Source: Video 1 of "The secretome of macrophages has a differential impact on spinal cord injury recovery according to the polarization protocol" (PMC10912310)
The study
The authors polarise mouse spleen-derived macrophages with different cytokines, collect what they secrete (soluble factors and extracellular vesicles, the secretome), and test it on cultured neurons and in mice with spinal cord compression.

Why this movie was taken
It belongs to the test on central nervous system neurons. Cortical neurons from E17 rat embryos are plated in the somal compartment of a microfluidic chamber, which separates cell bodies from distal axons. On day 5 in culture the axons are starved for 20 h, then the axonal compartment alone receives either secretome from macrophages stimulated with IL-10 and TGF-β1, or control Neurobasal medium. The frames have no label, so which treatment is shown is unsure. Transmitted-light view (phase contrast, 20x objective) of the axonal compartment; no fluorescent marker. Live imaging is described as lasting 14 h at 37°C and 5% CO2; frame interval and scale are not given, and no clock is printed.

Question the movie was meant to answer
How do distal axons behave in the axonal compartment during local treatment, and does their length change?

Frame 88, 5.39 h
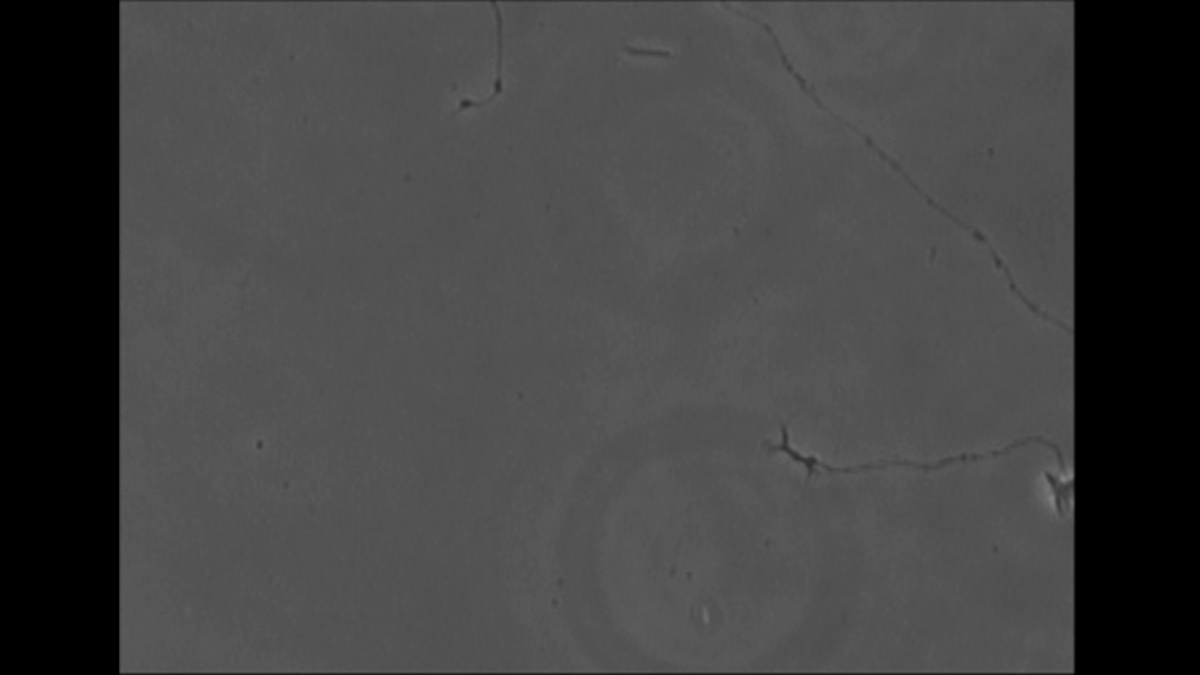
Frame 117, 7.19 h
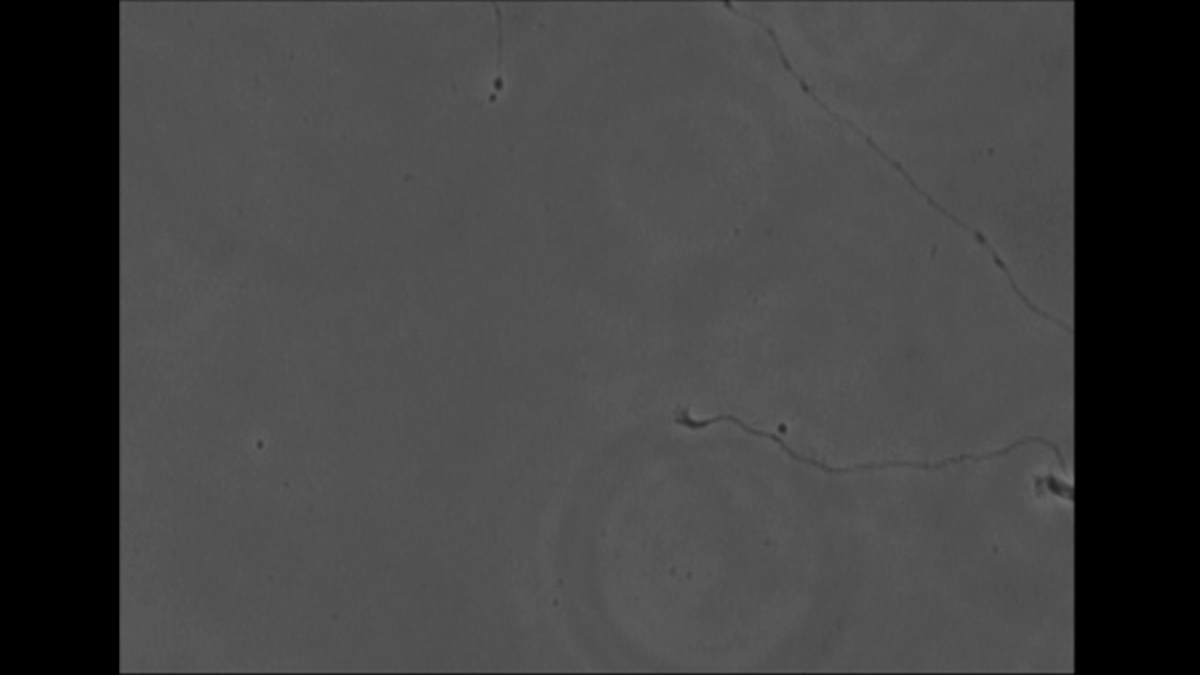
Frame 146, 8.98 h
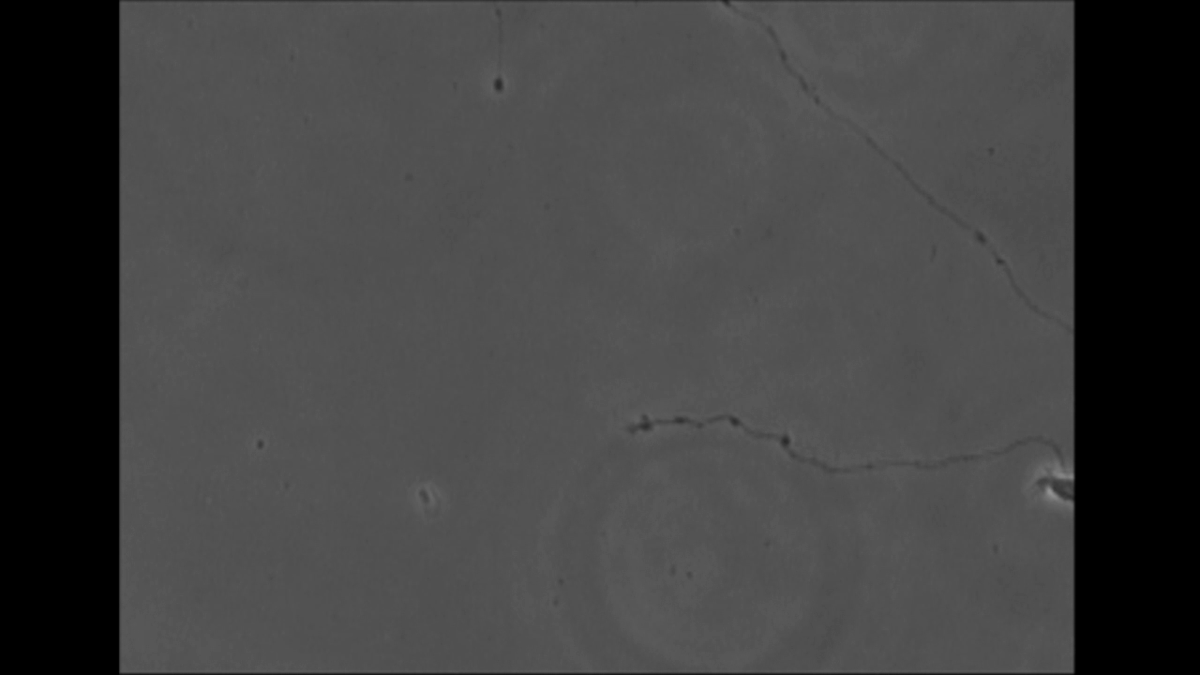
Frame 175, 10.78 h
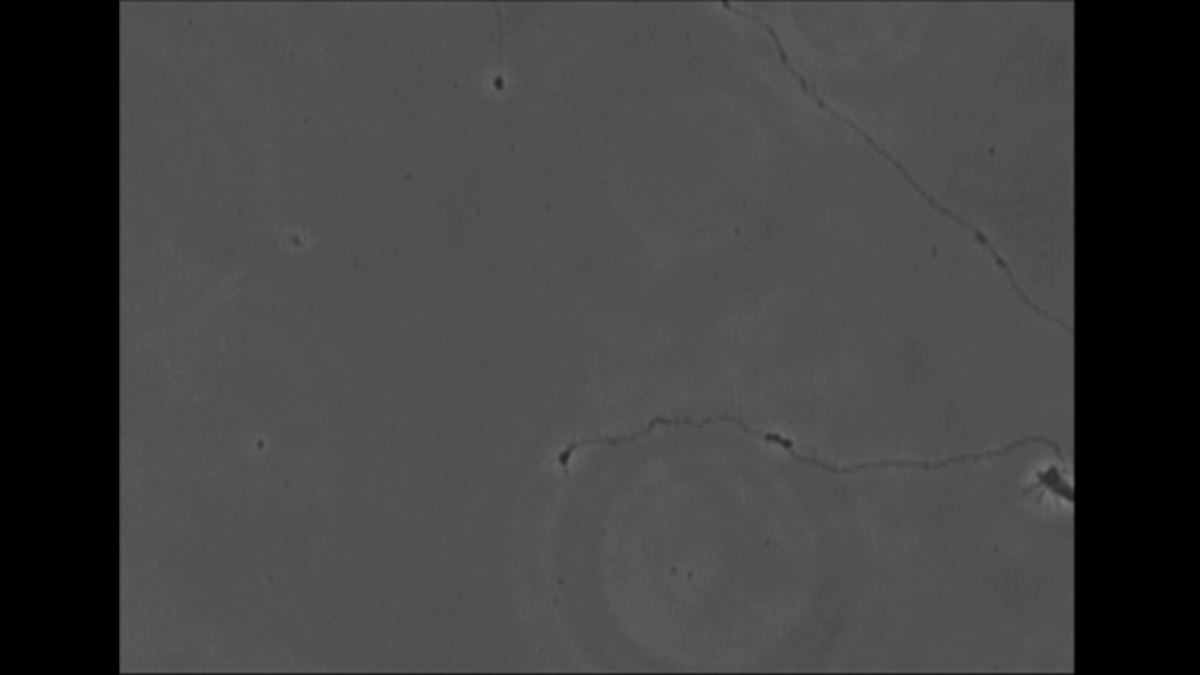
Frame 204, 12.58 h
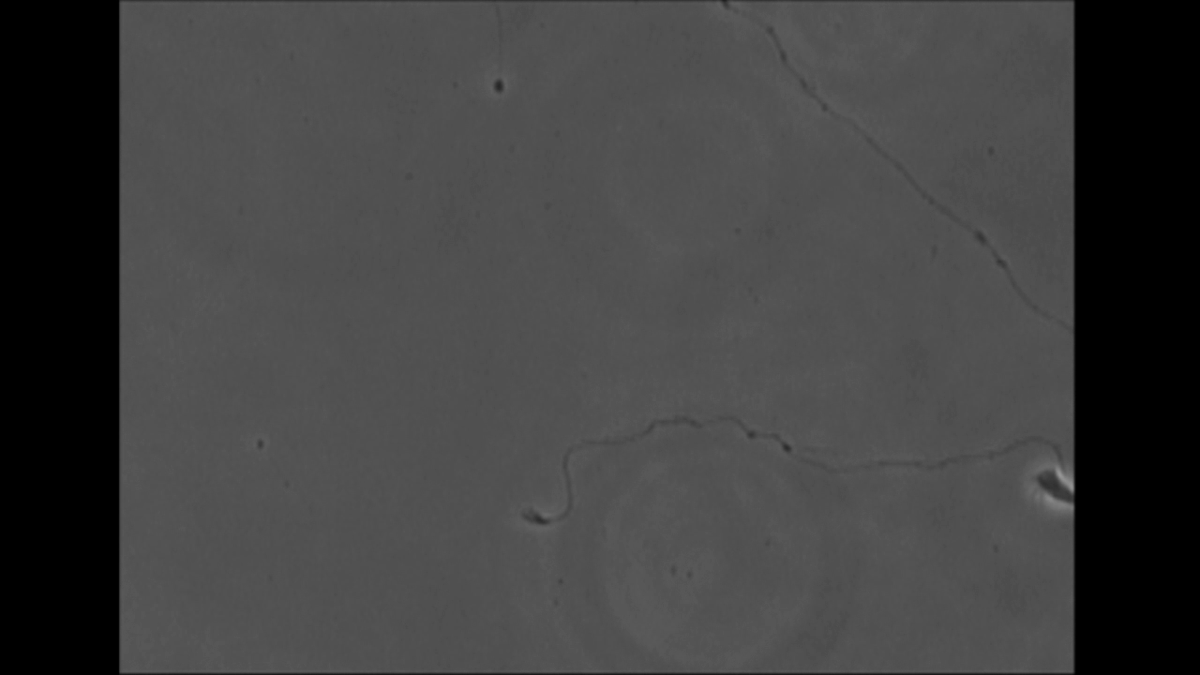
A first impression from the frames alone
A second neurite may run bundled along the turning axon and partly unzip at the bend. The frames show extra strands at nearly the same place at two times. A faint loop leaves and rejoins the shaft at about 5.6 h. From about 11.96 h a faint strand cuts across the concave side of the bend as a chord, and it carries a bead at 13.19 h that is gone at 13.57 h. The notes treat these as separate events. A single inference could join them: a thin recurrent collateral (perhaps the hooked process of 5.14 h folded back onto its own shaft) or a follower axon lies bundled on the main shaft. Taut shafts are known to peel apart and shortcut a bend when tension beats adhesion, and the chord fits that. The bead at 13.19 h could then be the retreating tip of this hidden neurite rather than cargo. If so, some of the 'axon length' and 'transport' seen here belongs to two processes.

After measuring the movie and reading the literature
A second thin strand at an axon's bend
In one growing nerve fibre, a faint second strand beside a bend is seen once at about 5.6 hours and again from about 11.5 hours to the end, when it cuts the corner while the old path at the bend turns much fainter; whether it is a second nerve process or a leftover thread cannot be told from this film.

The first reader proposed that a second neurite runs bundled along the turning axon and partly unzips at its bend. First, what speaks against it: nothing here can label a membrane, no second line is reliably seen for about four hours between the two sightings, and a check of whether darkness leaving the shaft turns up in the new strand did not support a clean split.

The strands themselves are real. The film holds 38 distinct images about 22 minutes apart. In image 15 (about 5.6 h) a thin loop leaves and rejoins the shaft, with depth 5-6 against noise of 0.3. From image 31 (about 11.5 h) a chord crosses the concave side of the bend. On one fixed path it exceeds the empty-field 99th percentile in 7 of 7 images from 31 to 37 and in 0 of 15 images from 16 to 30; image 31 alone is marginal. It is in every held frame and absent on a path shifted along the shaft.

As the chord appears, the old shaft fades just soma-ward of the vertex to 0.30 of its earlier depth, the largest fall of 23 windows, and it is fainter in 7 of 7 images than in any of the 13 before. Stretches beyond x=880 do not fade. But the shaft also fades distally, where there is no chord, and the darkness lost at x 835-848 does not reappear beside it. So the coincidence is seen; the cause is not. Peeling of a second neurite, a shortcut by the main shaft that leaves a tether, and a new protrusion beside a thinning shaft all remain, at about one in three each.

Joining loop and chord is weaker still. They overlap within 1-3 pixels, but a growth cone sat at that place just before the loop. The hook of 5.14 h has roughly the right length to have folded down, yet it is gone one image later.

The bead is probably not a retreating tip. An equally dark bead disappears from the fork as it appears on the chord, and chord distal to it remains in both later images.

The paper draws each axon as one trace and skeletonises total length; the passages, Figure 4 and supplement do not mention the event. Zippering of axon shafts is well described (PMC5478281). This is one bend of one axon, with unknown treatment. Sparse two-colour membrane label with minute-scale imaging would decide.

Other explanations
1. The main shaft shortcuts the bend and leaves a tether on the old path (about 30%). For: the old path fades to 0.30 at x 835-850; the bead seems to use the chord; the vertex is pinned at a former side-arm site. Against: the chord is faint at its soma-ward end, and the old path distal to the vertex is as dark as the chord (4.4 against 4.0 at x=812, images 36-37).

2. A new lateral protrusion beside a thinning shaft, unrelated to the early loop (about 30%). For: the shaft fades over x 700-850, wider than the chord; darkness lost at x 835-848 does not reappear in the chord; no strand in images 20-30. Against: near-identical track; dimming at the vertex begins in the same image as the chord.

3. The early loop is a rim or trailing process of the growth cone (about 50% for the loop alone). For: the growth cone lay there in image 14. Against: it looks like a thin separate line rejoining the shaft.

4. The hooked process of 5.14 h folded back to make the loop (about 20%). For: similar length (about 71 px against 58 px, hand-traced). Against: hook already gone in image 14, no folding seen.

5. A follower axon bundled on the shaft (about 15%). A second growth cone sits at the right edge, but none is seen travelling along the shaft.

6. Compression, halo or focus artefact (under 10%). Against: present in every held frame, absent on the shifted path and in images 16-30. A local lift out of focus could explain part of the dimming and is not excluded.

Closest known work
PMC5478281 (Smit et al., eLife 2017; opened) is the nearest. Same: axon shafts in culture zip and unzip by a balance of adhesion and tension; loops appear on unzippering; thin lateral protrusions arise from shafts and touch other axons. Differs: many unbranched mouse olfactory axons, fast imaging. Left as new: at most one possible case beside a seemingly lone rat cortical axon, possibly involving its own process; not proved.

PMC2959082 (self-avoidance review; abstract only): sister processes usually avoid each other.

PMC7815929 (abstract only): adhesion patches arrest retraction of cut axons, related to pinning of a bend.

In checks no title or abstract described a branch folding back onto its own shaft and later unzipping.

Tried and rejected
- Claim that shaft material split between two lines, and that dimming is only at the bend: withdrawn after a check. The earlier fixed boxes (40.6 to 15.0 at x 835-850, no change at 880-915 and 980-1010) sampled only soma-ward controls.
- Minimum-cost ridge path above the shaft: too permissive, 0.2-0.4 in most images; missed the strand in image 35.
- Offset search of the path: image 31 scores 3.1 against a null maximum of 2.5, but images 16, 22 and 28 score 2.0-2.4, so it separates weakly.
- Straight-axon reading in a check: badly placed, not used.
- Following the bead to (863,466) in image 36: rejected, a spot near (866,466) is there earlier.
- P values in a check: successive images of one axon are not independent, so not used.

